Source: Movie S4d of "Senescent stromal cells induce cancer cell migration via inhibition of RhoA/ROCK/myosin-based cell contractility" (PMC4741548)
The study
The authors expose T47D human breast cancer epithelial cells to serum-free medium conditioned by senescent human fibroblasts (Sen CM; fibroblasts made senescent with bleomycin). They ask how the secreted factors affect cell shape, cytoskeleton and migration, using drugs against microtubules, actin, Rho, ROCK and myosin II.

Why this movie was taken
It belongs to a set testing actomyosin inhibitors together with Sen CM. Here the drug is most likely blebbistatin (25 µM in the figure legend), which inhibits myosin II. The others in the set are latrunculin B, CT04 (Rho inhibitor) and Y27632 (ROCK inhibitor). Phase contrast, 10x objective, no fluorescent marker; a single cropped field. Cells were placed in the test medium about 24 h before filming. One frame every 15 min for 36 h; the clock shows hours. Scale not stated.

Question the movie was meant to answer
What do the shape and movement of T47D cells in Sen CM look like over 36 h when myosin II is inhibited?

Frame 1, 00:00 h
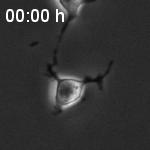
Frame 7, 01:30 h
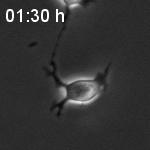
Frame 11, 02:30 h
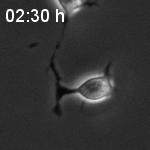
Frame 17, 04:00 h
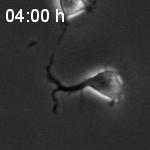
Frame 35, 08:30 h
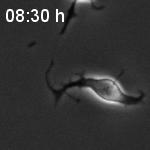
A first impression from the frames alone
The cell shuttles back and forth over its own footprint instead of wandering. Seen: the notes treat the reversals as separate events, but over 36 h the body goes back and forth along roughly one axis. It reaches one end near 08:00 h, the other near 14:00-15:00 h, returns by about 22:30 h, is back at the far end by about 27:30 h, and turns again near 32:45 h. Half-cycles read from the sheets last roughly 5-8 h, and the later ones look shorter. The final position is close to the starting region despite many body lengths travelled. Inference: motility is strong but confined, as if the cell were a tethered oscillator. Each advance leaves an anchored process that later becomes the next front. Strain in the tethers, local depletion of adhesion or protrusion factors at the front, or preference for a self-deposited matrix track could each drive the turn. With about five turning points in one cell, regular timing could be chance.

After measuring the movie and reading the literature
Drugged cancer cell reverses repeatedly, caged by its processes
One breast cancer cell, probably with its myosin II blocked, reversed five times in 36 hours and ended about one body width from where it began; the paper already calls such confinement within a cell's own extensions "caged", and neither a true oscillation nor control by the tethers is shown.

The tests that would settle this finding cannot be run here: many tracked cells with and without blebbistatin, cutting of tethers, and a uniformly coated substrate. What follows is one cell, and of the four cells I tracked it alone shows repeated alternation.

The cell, most likely a T47D cell in senescent-fibroblast medium with blebbistatin, moves for all 36 h but gets nowhere. Marking the body every three frames gives five reversals, at 7.5, 15, 22.5, 27.75 and 33 h. They are independent of threshold, survive added noise and appear within 45 min in an automatic track. Path is 384 px, net displacement 29 px, about one body width. Fixed debris excludes drift for the first 16 h.

Two parts of the description fail. The main axis carries 85% of the variance to 27 h but 67% overall, with ranges of 86 and 69 px. Only 54-76% of each later sweep covers ground the body had visited.

Walks built from the same steps make five or more turns in 0.2-2% of cases and match the negative velocity correlation in under 1%. Radius of gyration is weaker (P 0.01-0.09) and the evenness of intervals unremarkable (P about 0.1). These tests were chosen after seeing a cell the authors chose. 'Confined and reversing' is fair for this cell; 'oscillator' is not shown.

Do tethers guide it? Pooled over six legs, the body lies on an already present tether more than chance (0.41 against 0.12, P = 0.007; P = 0.03 for the five legs after a turn). But this rests on three legs, no single leg reaches P 0.05, and two legs follow no tether. A reversing cell also meets its own tail anyway. Guidance in some legs is seen; tethers as the cause of turning are untested. A self-deposited track is possible, but its growing period is absent.

The probable Y27632 cell returns once between two retained tethers and the probable CT04 cell runs far before shuttling; the Sen CM and FM+CT04 cells advance. A drug-free branched cell also stays among its processes, so the drug's role is open.

The source paper already reports the core: under CT04, Y27632 and blebbistatin some cells are 'caged' within their extensions. Figures 4 and 6 give only population MSD, which is little changed by blebbistatin. Reversals and their timing are not reported; that single-cell detail is what remains.

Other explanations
1. Chance turns of a persistent walker plus authors' choice of cell, about 25%. For: one chosen cell; the other three tracked cells lack the negative correlation; radius of gyration P 0.04-0.09 for persistence 1.5-1.8 h; evenness P about 0.1. Against: turn number and velocity correlation are rare (0.2-2%), though post hoc.
2. Self-deposited track that attracts the cell back, as in MDCK cells (PMC8257581), about 10%. For: 54-76% of swept area revisited. Against: there, period and amplitude grow with time; here intervals go 7.5, 7.5, 5.25, 5.25 h. No substrate label, so untested.
3. Internal polarity oscillator (PMC5436877), about 5%. For: fairly even intervals. Against: only four; ROCK inhibition reduced oscillation there.
4. Contact with a neighbour may contribute to the last turn: one touches the upper tether near 32-33 h. A neighbour above is also joined by a thin strand during the first 4-5 h.
5. Drift or tracking artefact: excluded for frames 1-66 by fixed debris, and unlikely later because distant tether ends hold position and two trackers agree.

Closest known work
Nearest: PMC4741548 (source, opened). Same: motion confined within extensions under Rho/ROCK/myosin II inhibitors, 'caged'. Differs: no reversals or timing; its caged cells stay within their own size, while this cell ranges over about three body widths.
PMC8257581 (opened at passages). Same: single epithelial cells reverse repeatedly, over hours, on their own footprints. Differs: MDCK on printed fibronectin, period and amplitude grow, no myosin drug or long tethers.
PMC5436877 (opened at passages). Same: cancer cells sorted as persistent, random or oscillatory. Differs: melanoma on post arrays; ROCK inhibition lowers the oscillatory fraction.
PMC5662575 (abstract opening from search only): polarity persists under myosin inhibition through individual protrusions.
Left as new: the timing and number of reversals in one cell, and that it partly runs along existing tethers.

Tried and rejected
Threshold segmentation (took in tethers and halo). Automatic tracker as absolute position (7 px offset; kept only for turn times). Regular period (P about 0.1). Single axis (67%). Every leg follows an old tether (zero overlap on legs 3 and 5). Growing period of footprint memory (not seen). Same reversal pattern in other cells (positive or near-zero correlation in s008, s013, s014; a check, coarse 20-position tracks). Micrometre conversion not attempted (no scale). Not possible here: many cells, tether cutting, coated substrate.

